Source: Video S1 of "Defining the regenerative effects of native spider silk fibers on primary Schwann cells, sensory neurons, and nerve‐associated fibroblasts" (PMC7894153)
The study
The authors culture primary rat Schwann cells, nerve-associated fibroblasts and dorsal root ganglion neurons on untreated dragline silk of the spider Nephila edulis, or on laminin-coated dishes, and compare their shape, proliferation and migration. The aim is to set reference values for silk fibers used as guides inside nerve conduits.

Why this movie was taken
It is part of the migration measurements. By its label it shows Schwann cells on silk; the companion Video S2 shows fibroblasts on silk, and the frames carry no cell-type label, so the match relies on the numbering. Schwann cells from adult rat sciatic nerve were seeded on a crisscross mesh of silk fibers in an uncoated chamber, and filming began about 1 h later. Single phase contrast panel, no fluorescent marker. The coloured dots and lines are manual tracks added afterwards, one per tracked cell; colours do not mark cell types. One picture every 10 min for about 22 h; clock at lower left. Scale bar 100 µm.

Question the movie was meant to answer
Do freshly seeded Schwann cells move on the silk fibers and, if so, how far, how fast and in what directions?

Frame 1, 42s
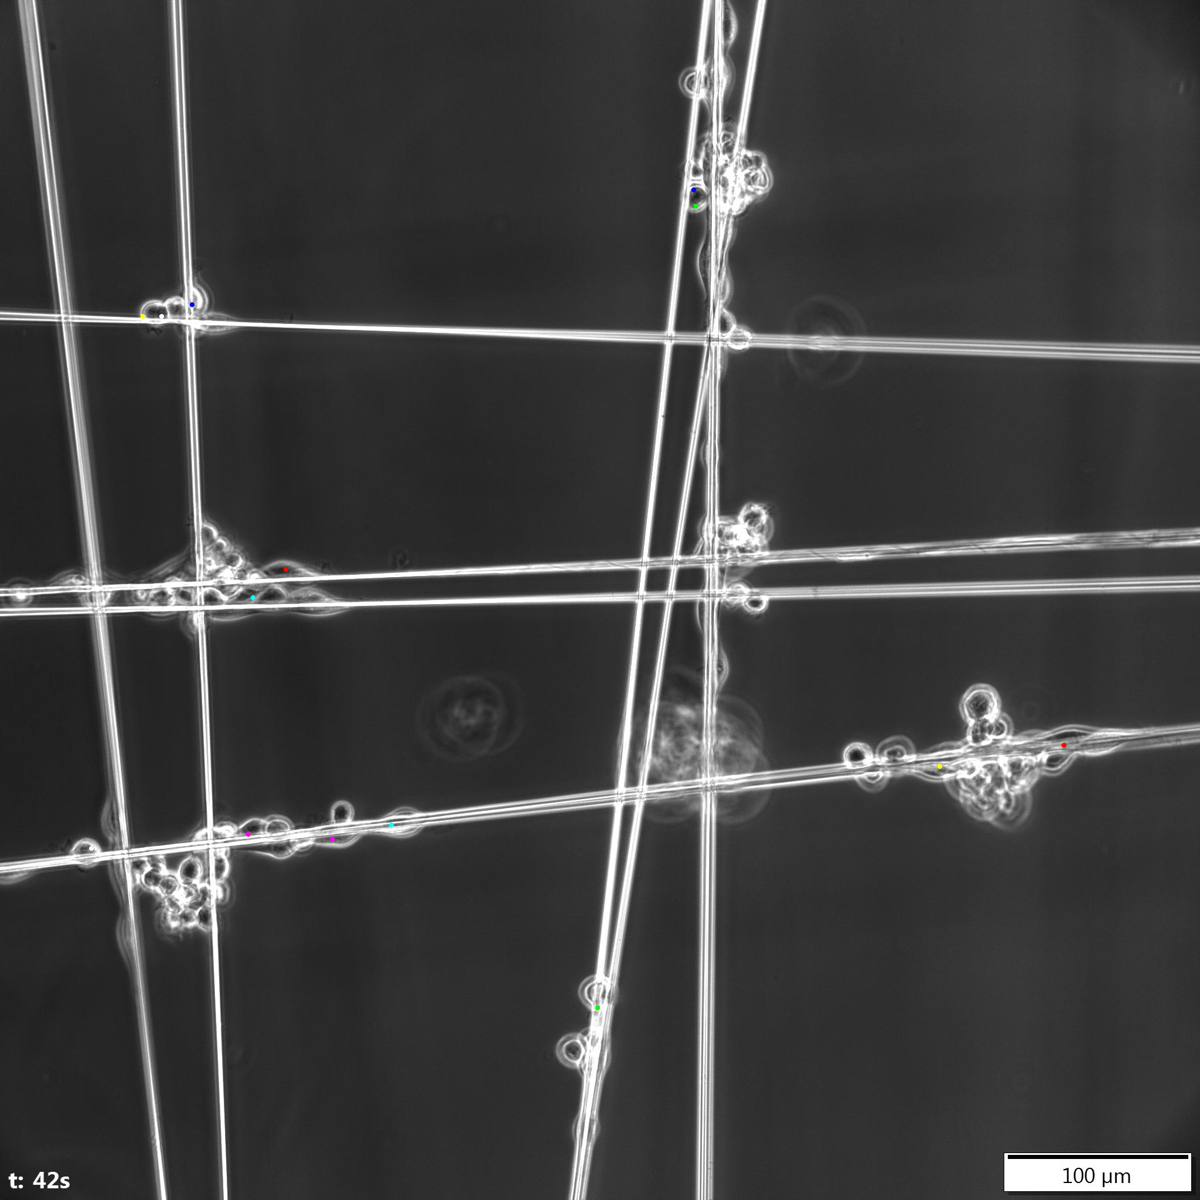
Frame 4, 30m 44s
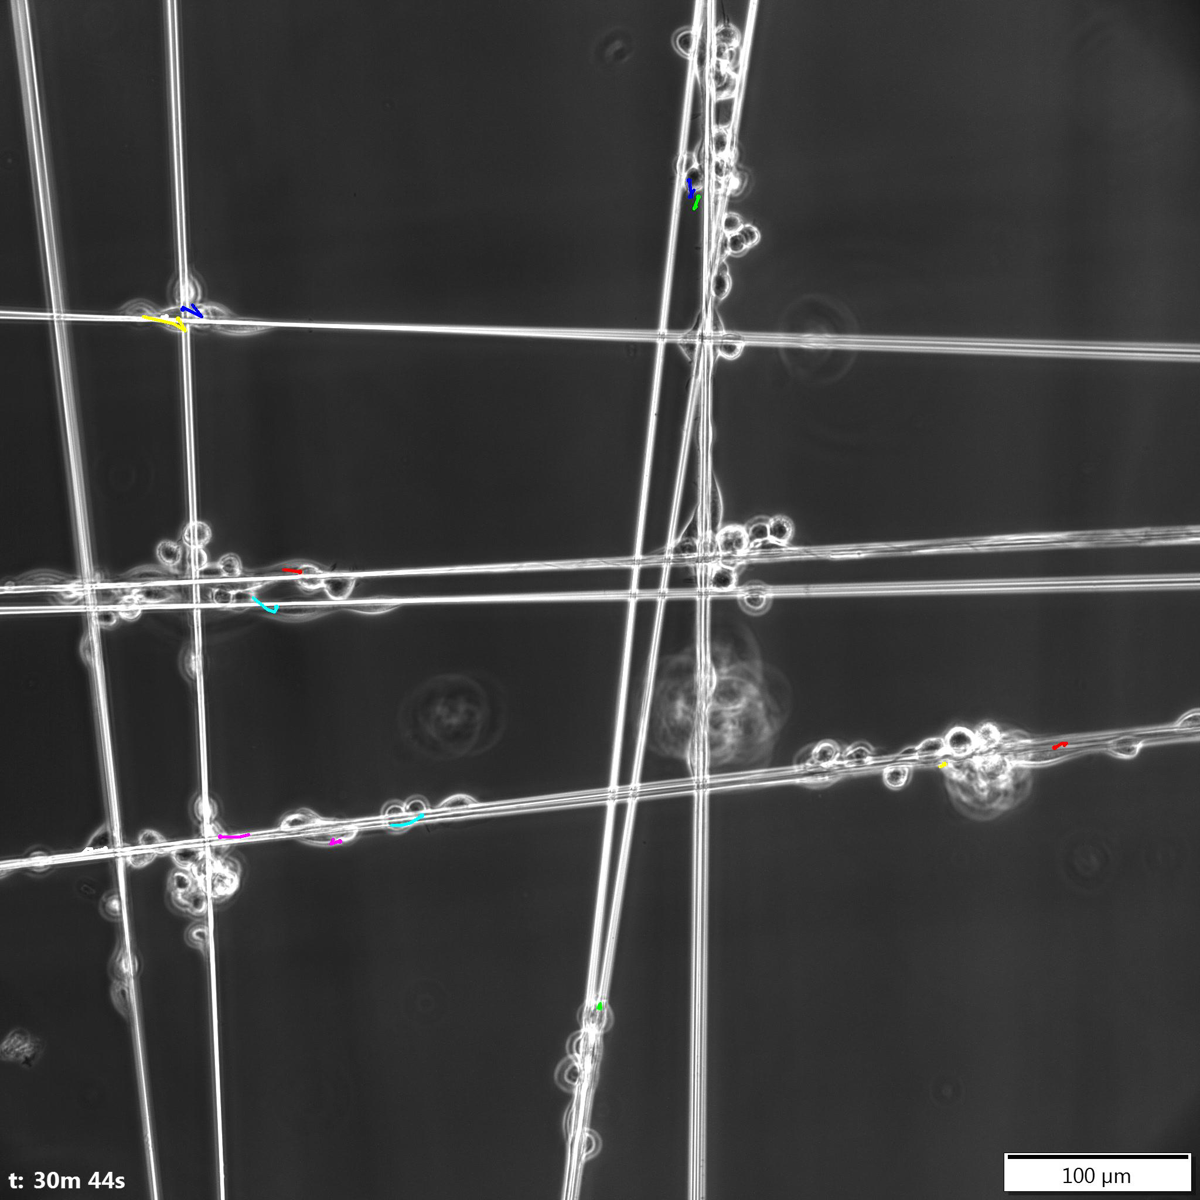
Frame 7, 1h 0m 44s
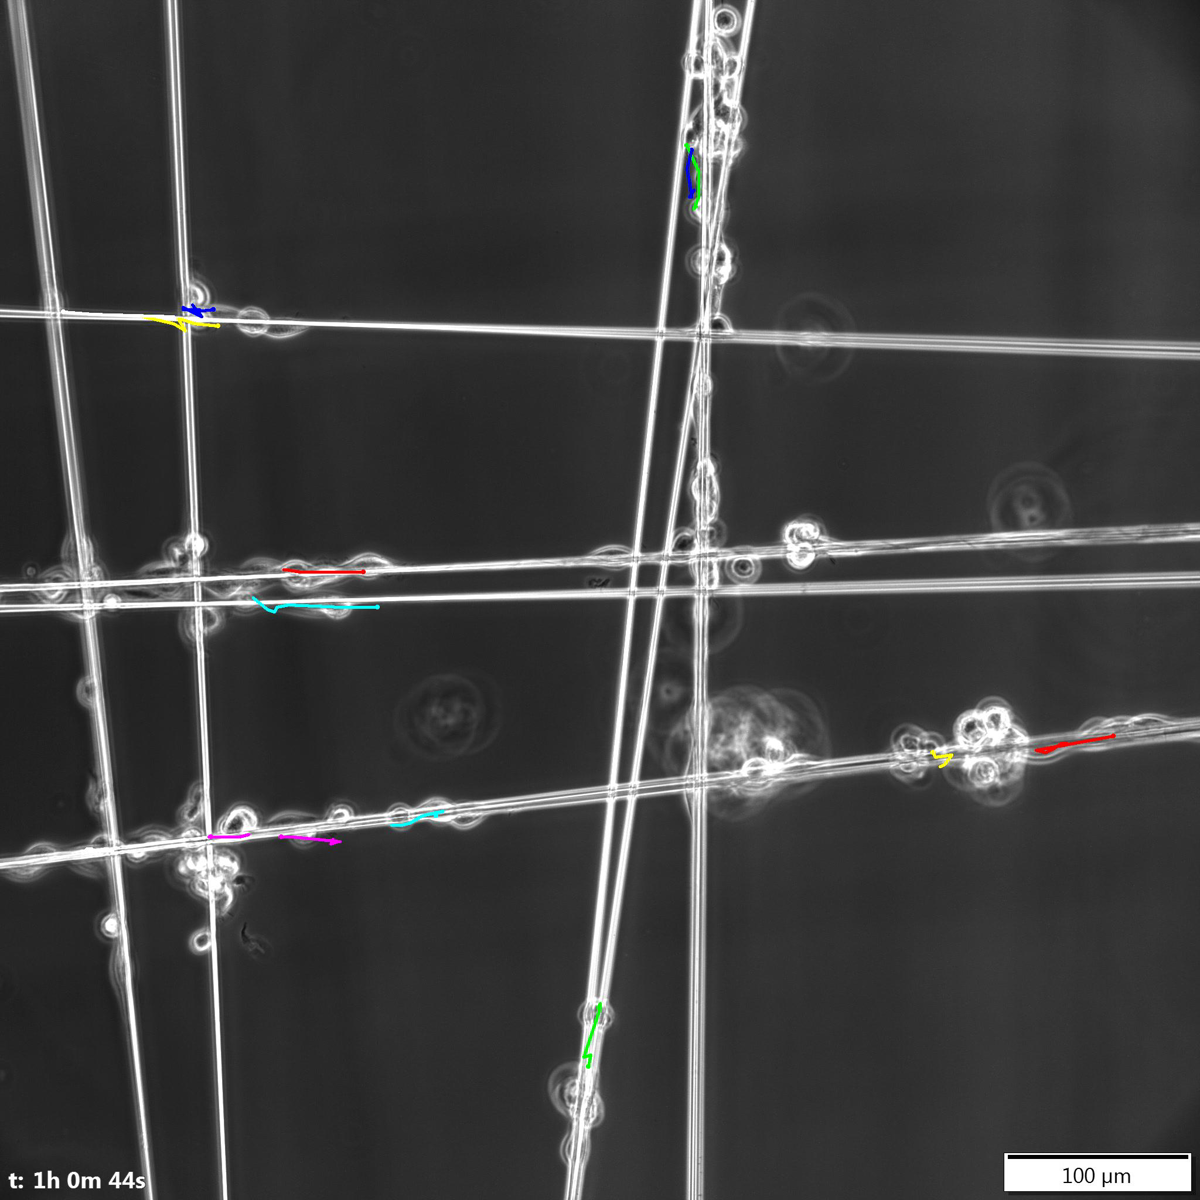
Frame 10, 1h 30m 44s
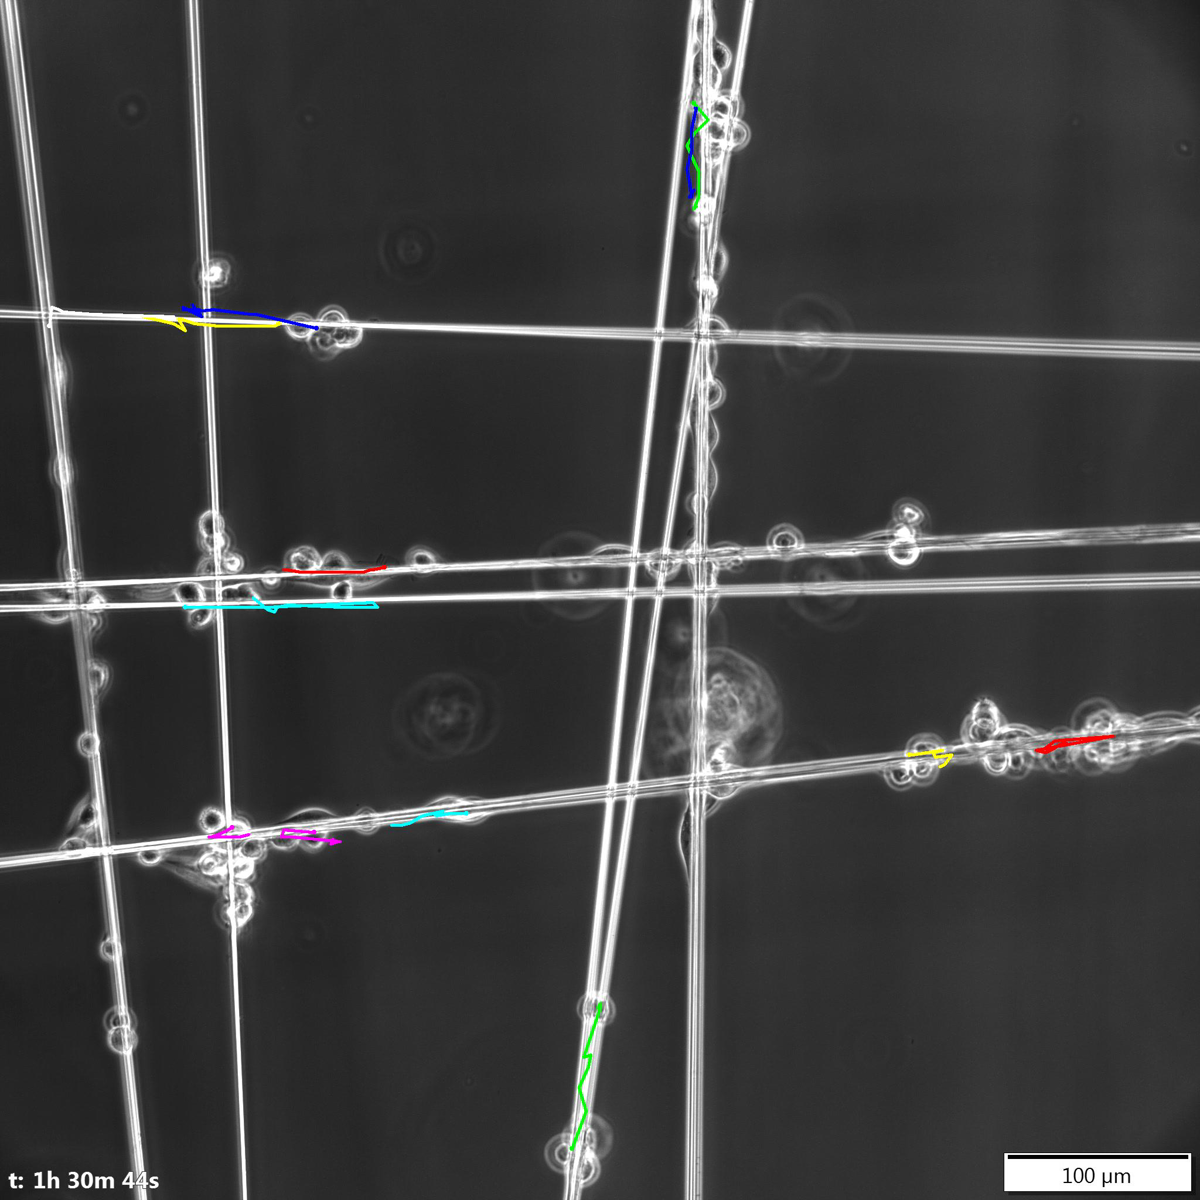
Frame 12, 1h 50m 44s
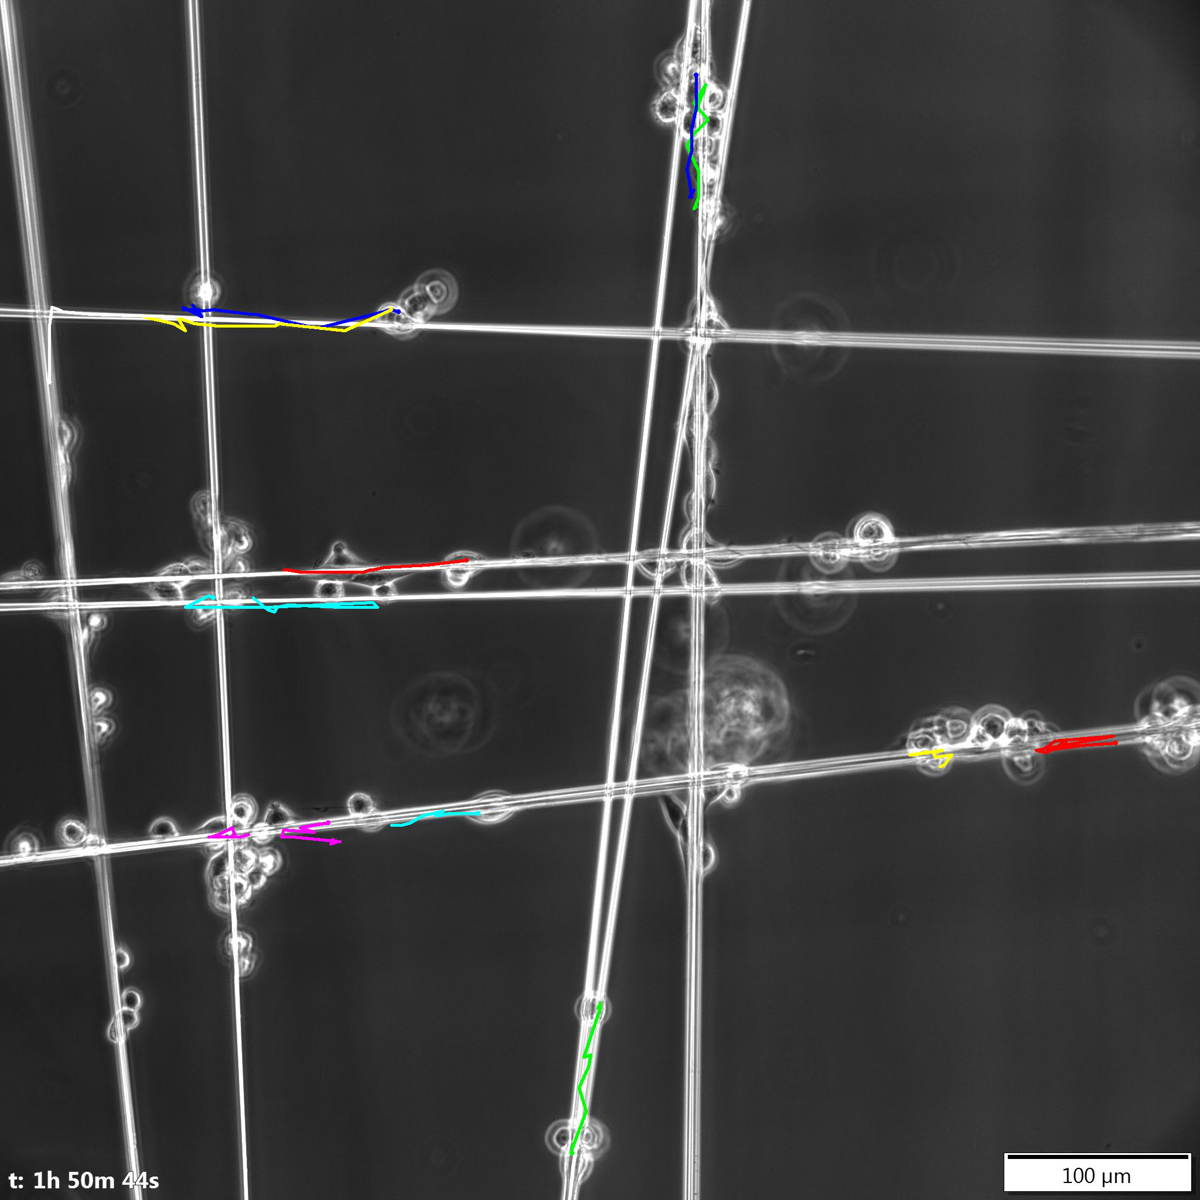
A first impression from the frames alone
The gap between the two left strands opens by roughly 20 µm, mostly near 1h10–1h30, as cells bridging that region round up. By eye in the close-ups, the leftmost strand moves gradually away from its neighbour. The second strand shifts the other way by about 12 µm, mostly between frames 8 and 10, and both then stay nearly fixed. The shifts oppose each other, so stage drift cannot explain them. In the early frames tapered cells lie around and between these strands; round cells and clumps are more frequent after the jump. In the same window, the tracked cell on the lower middle strand snaps back about 100 µm to the crossing on the moving strand. Adherent cells may have held the strands together and released them on letting go, which would make the mesh a crude traction-force sensor. The alternatives are purely mechanical: silk relaxing in warm medium, slipping at its mount, or losing the load of a clump. The notes treat these shifts only as a tracking error.

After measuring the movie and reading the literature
Silk strand jumps sideways; cause unseen, perhaps slip
Two neighbouring silk strands really do move about 28 µm apart, half of it in one 10-minute step, but this single event does not show that cells let go, and a slip or release outside the picture fits the lasting shift better.

The first reader saw the two left-hand silk strands move apart and proposed that cells had held them together. Without a cell-free mesh, a myosin inhibitor or a view of the mounts, this movie cannot test that cause, and there is only one large event.

The movement itself is real. The strands separate by 26-30 µm between frames 1 and 23, and 13-16 µm of this occurs between frames 9 and 10. The second strand jumps right by 10.5-11.8 µm while the leftmost moves left by about 3 µm; four of six usably tracked strands do not step, so the stage did not cause it. One correction: the leftmost strand's earlier 'gradual' movement is mostly drift, shared with the central strands and with objects off the mesh.

Did cells release it? Of two visible losses of cell material from the gap, one begins a frame before the jump and the other, the clump that clearly filled the gap, happened about 40 minutes earlier without any step.

The fibre's shape gives a second, imperfect test. A taut thread freed at one point in view should bend there by at least 4.8 milliradians, and the measurement recovers such a bend when it is added artificially. The real bend is about 3 milliradians just after the jump and 1.4-1.9 at frames 11-15. By frames 20-31 it is close to zero, while the full 24 px shift remains, nearly equal from top to bottom. So forces in view changed, but do not account for the lasting shift. Three points weaken this argument: the strand is not parallel at frames 10-15, the later state includes a second small step, and four other intervals show smaller bends with almost no displacement, which the simple string model does not predict.

I infer a slip or release outside the picture (55%), at the mount or another fibre contact of a hand-wound, recently wetted mesh. Other spider-silk papers report supercontraction and failing glue spots. Cell release, in view or outside it, keeps about 37%, mainly because the two strands recoil in opposite directions.

Video S2 shows no such event, but has fewer cells, another cell type and another mesh. The passages read in the source paper do not mention fibre movement, though Fig. 6C contains the before and after spacing. Cells deflecting suspended fibres, and sudden recoil on adhesion failure, are known elsewhere. The practical lesson is small: in this movie, tracks on the moving strand can include up to about 12 µm that is not migration, against a reported mean path of 1,100 µm.

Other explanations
1. Cells IN VIEW let go, as main cause (about 17%). For: cell texture at the upper middle strand starts to fall at frame 9, one frame before the jump; opposite V1 recoil; transient kink. Against: kink is at most two thirds of the minimum needed and fades; 1 of 2 visible losses of bridging cells had no step; no later comparable step in 22 h.
2. Cells or a clump OUTSIDE the field let go (about 20%). For: opposite simultaneous recoil; heavy cell load; the slope of -1.0 to -1.1e-3 at frames 11-15 is close to the 1.2e-3 minimum I estimate for one distant release. Against: nothing seen; the slope has changed sign by frame 20.
3. Wet-silk relaxation or supercontraction alone (about 7%). May explain V2's slow creep and could drive a slip; not by itself a one-interval jump.
4. Stage drift, refocus or splice as cause of the step (about 1%): 4 of 6 strands do not step. Drift does explain most of V1's earlier movement.
Secondary, seen: after the jump, cells at the lower left crossing form a fan pointing left (frames 10-11) and the bottom of V2 lags about 2 px until frame 16. Untested: that the cells cause the lag (about 1 µm).

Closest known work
Nearest: PMC6414652 (opened): cells stretch synthetic fibre matrices, adhesion failure gives sudden recoil and a cell jump. Same: stretch and recoil. Differs: deformable matrix near one cell, not silk strands on a frame, not Schwann cells.
PMC7374753 (opened): cells bridge suspended fibres and pull them inward; 282-505 nN per cell on 3-5 fibres. Same: bridging and deflection. Differs: calibrated force-sensing nanonets.
PMC12557527 (opened): traction from deflection of suspended fibres; calibrated.
PMC3144206 (opened passages): Nephila silk on steel frames; work at first impaired by supercontraction in medium. PMC4052499 (opened passages): crossed spider-silk array; glue spots failed and meshwork detached during staining. No strand jump in the passages read.
PMC11836930 (opened passages); PMC11468126 (opened, search words had no match): later Schwann-on-silk work, no fibre motion found in what I read.
Left as new: only the measured jump of one strand in this movie; the idea of fibres as force sensors is known.

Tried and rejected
Stage drift as the whole explanation: rejected with V3, V4 and off-mesh objects as references.
That the transient kink proves release in view: not accepted, it is too small and fades, while an injected kink of the required size is recovered.
That V2 moves strictly parallel throughout: rejected for frames 10-15.
A shared V1-V2 contact below the field, where the lines converge: not favoured, the step is smaller at the bottom.
Unusable tracks: V3b_100, H3_760, H4, V1_720 and several S2 points locked onto cells; H3_450 lost lock once (frame 11). Off-mesh object A at frame 1 reached the search limit. V1's local kink is too noisy. Gap widening dilutes the cell-texture measure.

